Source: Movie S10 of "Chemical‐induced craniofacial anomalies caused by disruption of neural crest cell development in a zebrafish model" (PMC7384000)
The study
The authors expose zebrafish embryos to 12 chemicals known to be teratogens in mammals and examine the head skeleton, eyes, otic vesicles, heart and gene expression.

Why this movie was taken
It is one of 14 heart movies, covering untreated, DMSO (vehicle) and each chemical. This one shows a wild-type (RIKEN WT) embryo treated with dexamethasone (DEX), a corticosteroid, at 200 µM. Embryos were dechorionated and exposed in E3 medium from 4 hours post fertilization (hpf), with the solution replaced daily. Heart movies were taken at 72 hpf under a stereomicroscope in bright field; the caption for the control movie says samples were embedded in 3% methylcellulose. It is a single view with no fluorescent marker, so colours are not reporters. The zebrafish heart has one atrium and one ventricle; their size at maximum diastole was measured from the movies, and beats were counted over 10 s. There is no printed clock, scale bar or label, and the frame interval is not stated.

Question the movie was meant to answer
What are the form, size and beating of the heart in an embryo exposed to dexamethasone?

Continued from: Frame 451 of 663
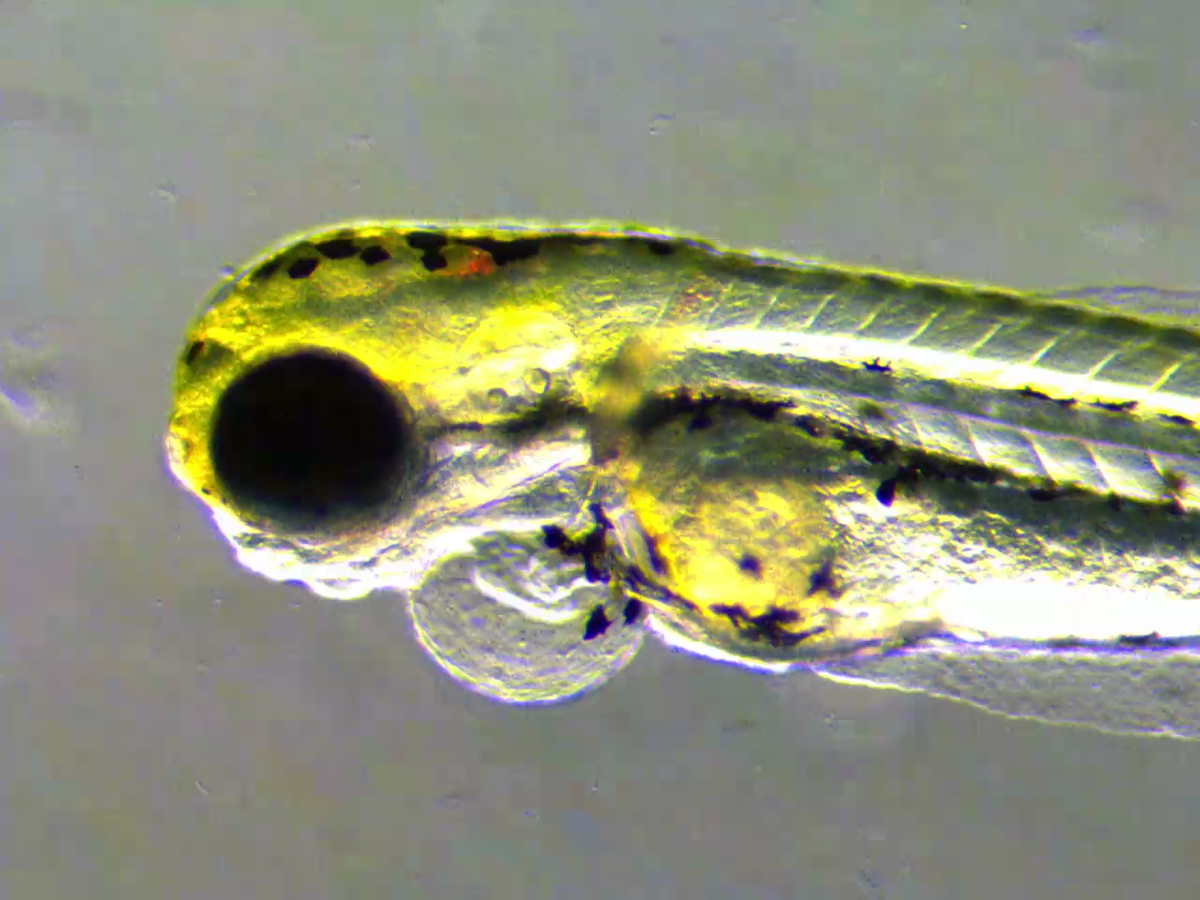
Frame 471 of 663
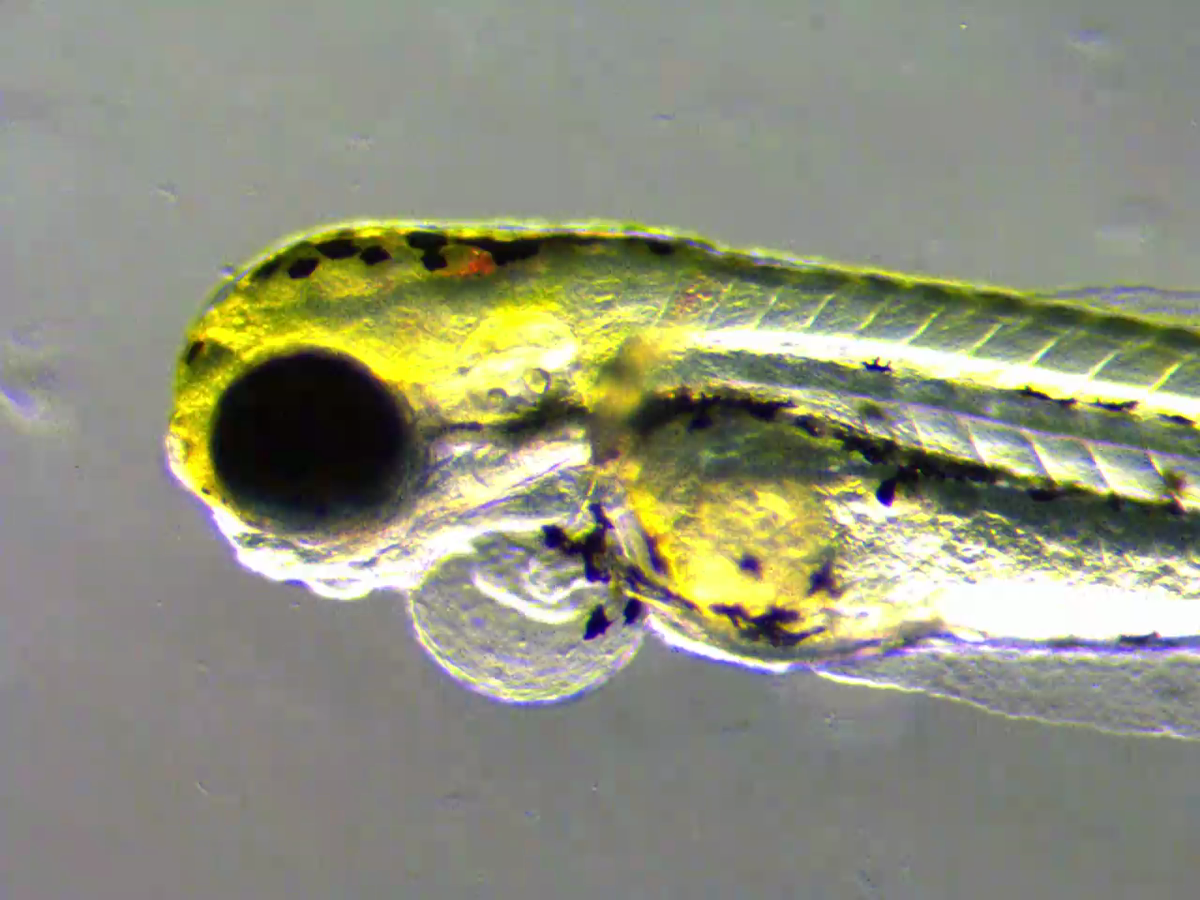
The heart has completed one more full beat, and the ventricle is filled again, probably just after atrial contraction. The ventricle kept a rounded outline until about frame 457, its rear beginning to draw up. By frame 461 its wall had become short, thick and angular, which fits contraction, and it stayed small until frame 468 while dark granular tissue occupied the probable atrium. It then rounded out within three frames as the inner contour separated.

The outline almost matches frame 451, but the pale streaks beside the pigment cells have given way to smoother, greyer tissue. The heart may therefore be slightly further past atrial contraction, since its wall had already begun to round at frame 469; a small beat-to-beat difference could look similar.

The refilling at frame 451 was again followed by one ventricular contraction, with no sign of block between chambers. The pericardium stays equally swollen, so this dexamethasone-treated heart remains compact and coordinated, with no blood tint to show what it moves.

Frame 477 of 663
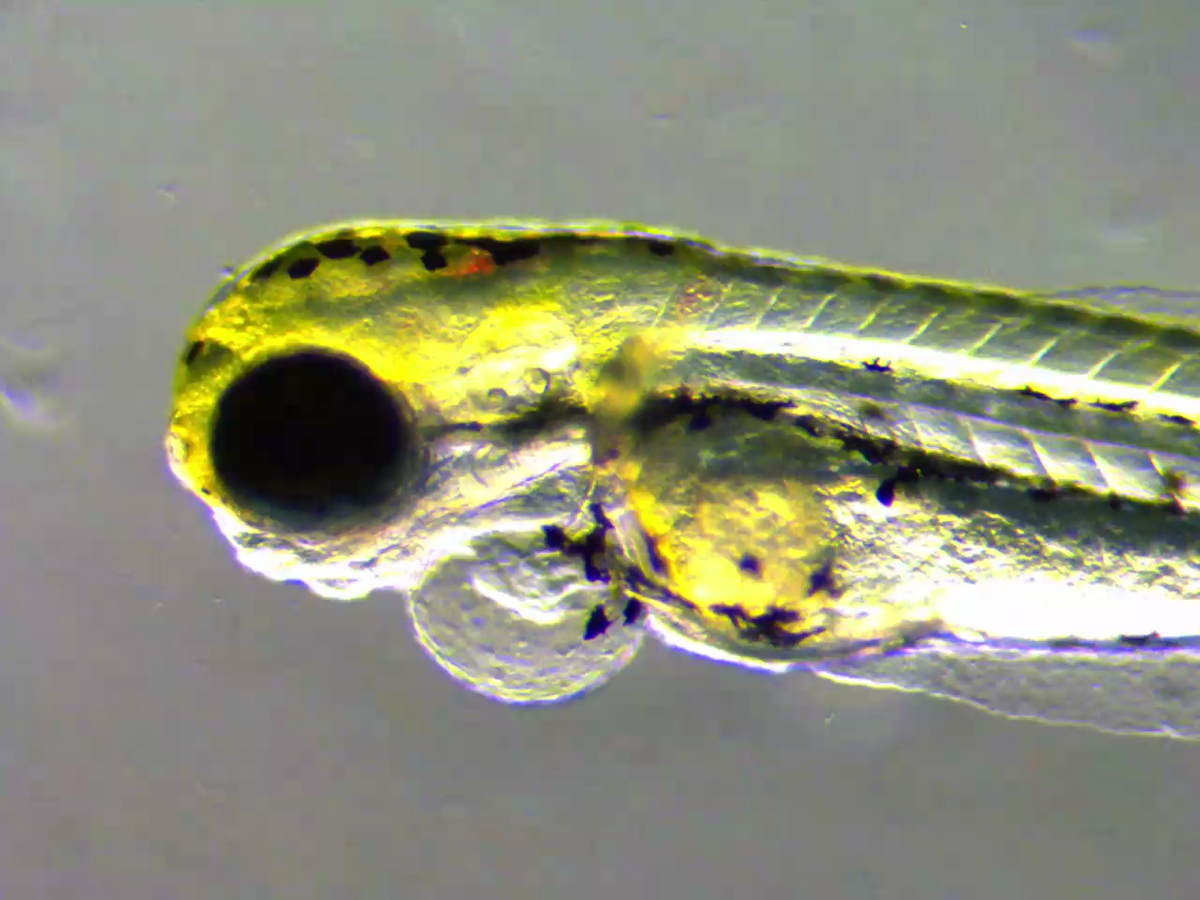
The ventricle is beginning to contract, the step expected after the filled state at frame 471, and the atrium has probably begun to refill. The smooth ventral wall holds to frame 473; by frame 475 its rear part has started to draw up and forward, and it looks the same now. The wall is slightly shorter and thicker, but not yet bent into its blunt angle. The inner contour has moved down close to it without fully merging, and its rear limb still reaches toward the yolk. A smoother, paler patch is opening beside the pigment cells, repeating the earlier pairing of ventricular shortening with probable atrial refilling.

This stage comes about 20 frames after the same stage at frames 455 to 457, so the contraction arrives on time and is not an early beat. The front of the heart hardly moves and the oedema is unchanged, so contraction remains coordinated but its output unknown.

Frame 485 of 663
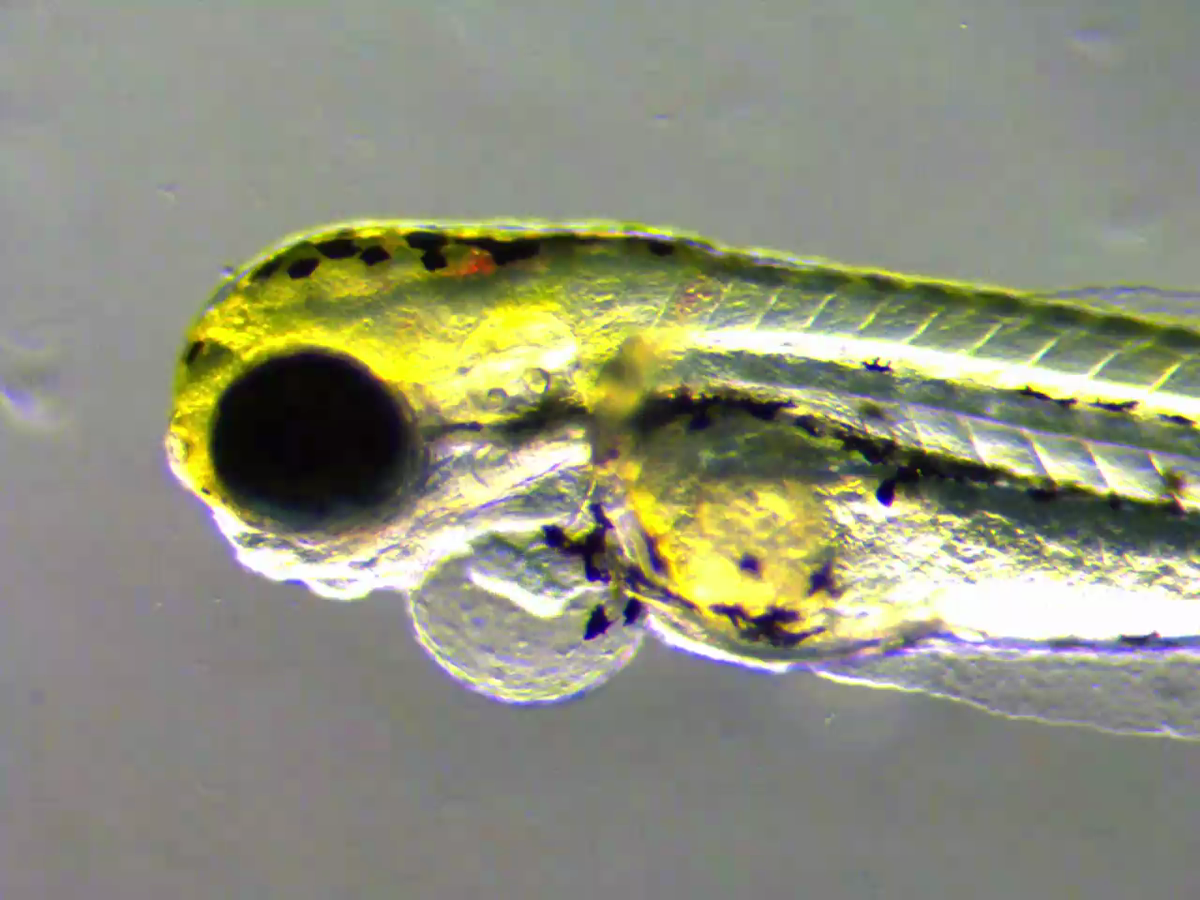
The ventricle has finished shortening and stays small while the atrium is probably refilled and close to its next contraction. By frame 480 the ventral wall is compact and blunt-angled and dark granular tissue has begun to replace the pale patch beside the pigment cells. From then until now the wall sags slightly, while the dark tissue spreads down to its inner face and the remaining inner streaks are lost into this granular mass.

The wall's slight sag might reflect early relaxation of the ventricular muscle, but without outward rounding there is no sign of substantial filling. This supports the earlier view that passive filling is small and that the ventricle depends on the atrial push, which at about 19 frames per beat should come within a few frames. The dark tissue shows no haemoglobin tint, so it is probably relaxed or folded atrial wall, perhaps with plasma poor in red cells, rather than packed blood. The oedema is unchanged.

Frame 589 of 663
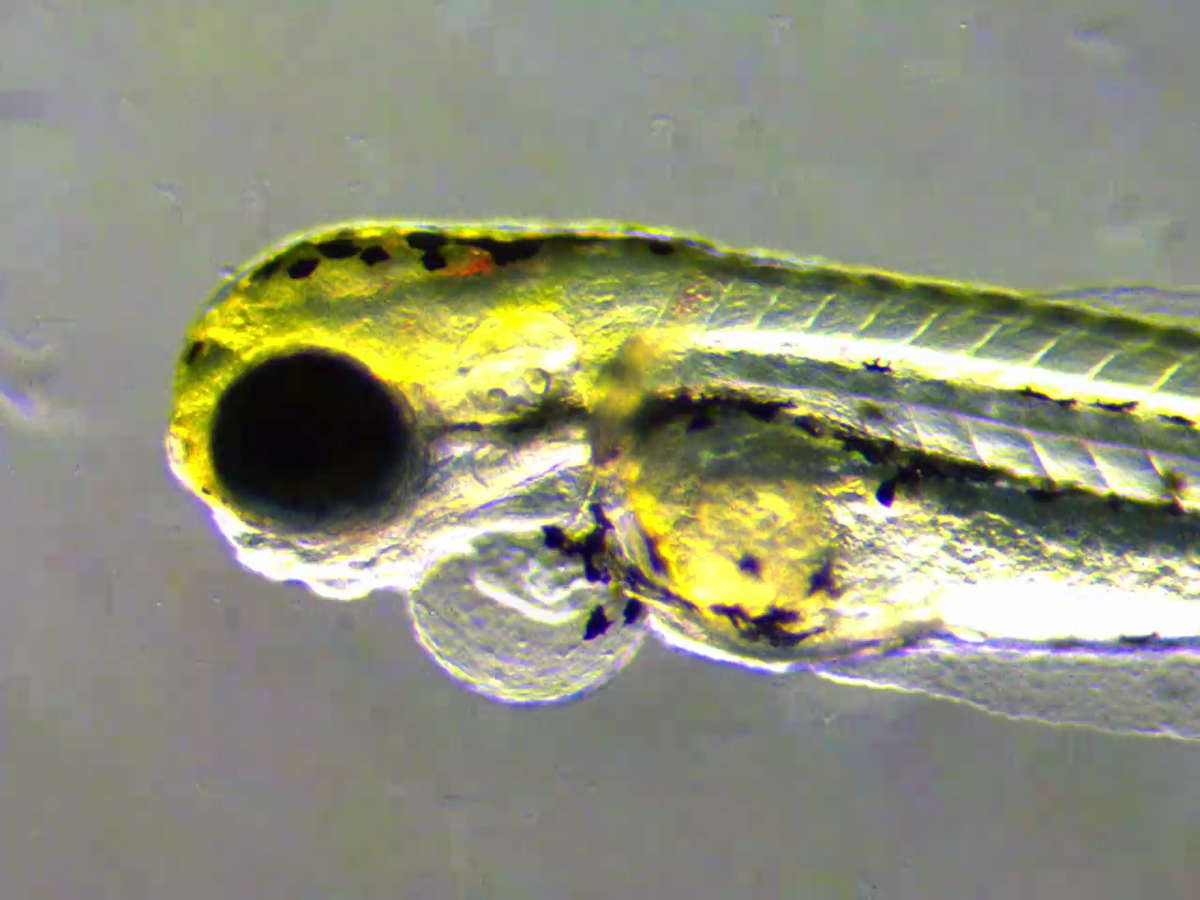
The dexamethasone-treated heart keeps beating as before: over about 100 more frames it has neither dilated, stalled nor lost its sequence. In the latest beat the ventricle stays rounded to about frame 573, its rear starting to draw up, and is short and thick-walled by frame 575. It is still bent at frame 583, is rounding out at 585 and is full by 587 as the inner contour reappears, probably through atrial contraction. It then holds that form to the present frame, looking much as it did at frame 471.

Six beats separate the fillings near frames 471 and 587, about 19 frames each, with none missed. The ventricle is small for about half of the latest one, as in earlier beats.

The unchanged pericardial swelling shows no visible fluid gain or clearance on this timescale. The trunk vessels still show no passing blood cells, so chamber coordination seems preserved while visible circulation is absent.

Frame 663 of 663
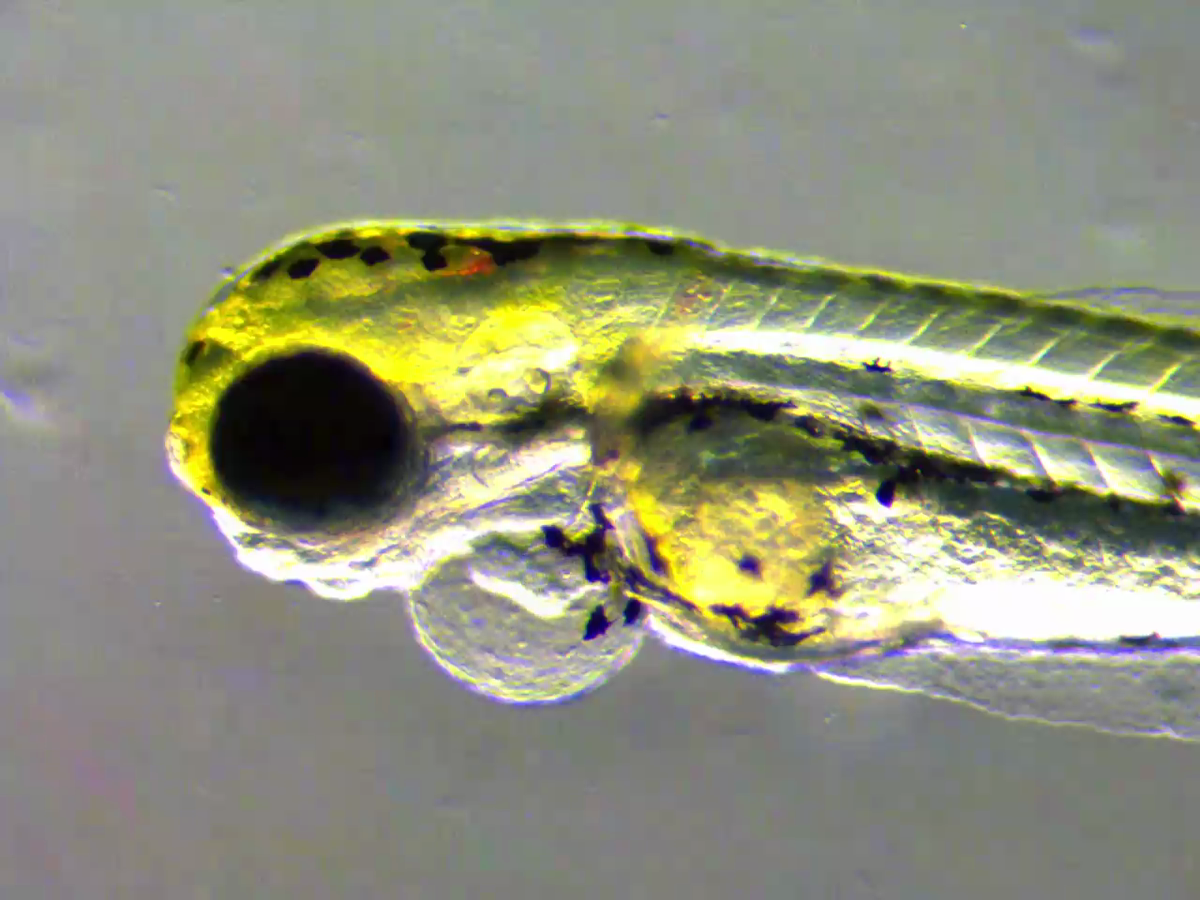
The ventricle has contracted and stays small, while the atrium behind it is probably refilled, so the movie ends late in a beat. In the latest cycle the ventricle is rounded with a separate inner contour at about frame 648, then draws its rear wall up within a few frames. From about frame 655 it stays short, thick and blunt-angled, and dark granular tissue without haemoglobin tint occupies the probable atrium.

Fillings come near frames 605, 625 and 647 after the one near 587, so these three beats take about 20 frames each. That is within the spread of earlier beats, and uneven video timing adds to it, so it gives no evidence of slowing.

Overall, this dexamethasone-treated larva has a compact, coordinated heart in a persistently swollen pericardium. Its beat interval in frames lies between those of the untreated and vehicle-treated larvae filmed in the same series. Unlike theirs, its heart shows no blood tint and its trunk vessels no passing cells, so the defect seen here is in form and circulation rather than in rhythm. One larva can't show that dexamethasone caused it.

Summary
In this larva a compact two-chambered heart beats inside a pericardium already swollen at frame 1 and equally swollen at frame 663. The chambers seem to alternate. The ventricle shortens, its rear wall drawing up into a thick, blunt-angled form (frames 53, 479, 663), while the probable atrium first looks pale and then dark and granular (frames 53-61, 477-485). The ventricle then rounds out within two or three frames, probably because the atrium contracts (frames 449-451). This order implies that excitation still passes from atrium to ventricle, although the chamber border was never distinct. From frame 27 to 647 the heart makes 32 beats of about 19.4 frames, none missed, and the stroke of the ventral wall doesn't decline. The stillness from about frame 11 to 26 is a repeated image: the untreated and vehicle-treated larvae's recordings stall over the same frames. Despite the steady beat, no blood is seen to circulate. The heart never takes on the haemoglobin tint that pulses through the control hearts, and the trunk vessels lack the streaming cells that are plain in both controls. The dark granular tissue is therefore more likely atrial wall, perhaps around plasma poor in red cells, than packed blood.

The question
The movie answers partly. Form: the heart is compact, set dorsally in an oedematous sac that is far larger than in the untreated and DMSO larvae, with a ventricle that is curved when filled (frames 1, 127, 451) and angular when contracted (frames 25, 663). Size: the ventricle looks small relative to the sac, but swelling exaggerates this, and with no scale or clear atrial border neither chamber can be measured reliably. Beating: it is sustained and coordinated. Its interval, about 19.3 frames, lies between the untreated larva's 18.7 and the DMSO larva's 20.9, so if all were filmed alike there is no slowing. The absolute rate, about 93 beats per minute, holds only for real-time playback at 30 frames per second. Output isn't measured, but the absence of visible flow suggests it is poor or that red cells are scarce. One larva per treatment cannot show that dexamethasone caused these features.

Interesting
First, the heart beats regularly yet moves no visible blood. Weak ejection, an obstructed outflow, or a shortage of red cells could each explain this. I am fairly sure that flow is not visible, unsure of the reason. Labelled red cells and heart muscle, imaged in treated and DMSO larvae, would separate these. In another study, dexamethasone-treated embryos had normal heart rates but larger ventricles and greater stroke volume [PMC4562295], so the rhythm here agrees with it and the poor circulation does not; a dose series would test whether this is a high-dose effect.

Second, the swelling seems concentrated around the heart, without obvious ballooning of the yolk or trunk. That could point to a cardiac or local vascular cause rather than general osmotic failure. I am moderately sure of the pattern, not the cause. Glucocorticoid-receptor mutants given dexamethasone, with tracer dye in the blood to detect leakage, would test it.

Third, the ventricle's front end barely moves while its rear wall does most of the stroke, and only about a fifth of its outline returns before the probable atrial push. This could mean tethering at the outflow, a stiff or compressed ventricle, or just viewing angle. I am sure of the motion, unsure of its meaning. Light-sheet imaging of labelled heart muscle, before and after draining the pericardial fluid, would test it.

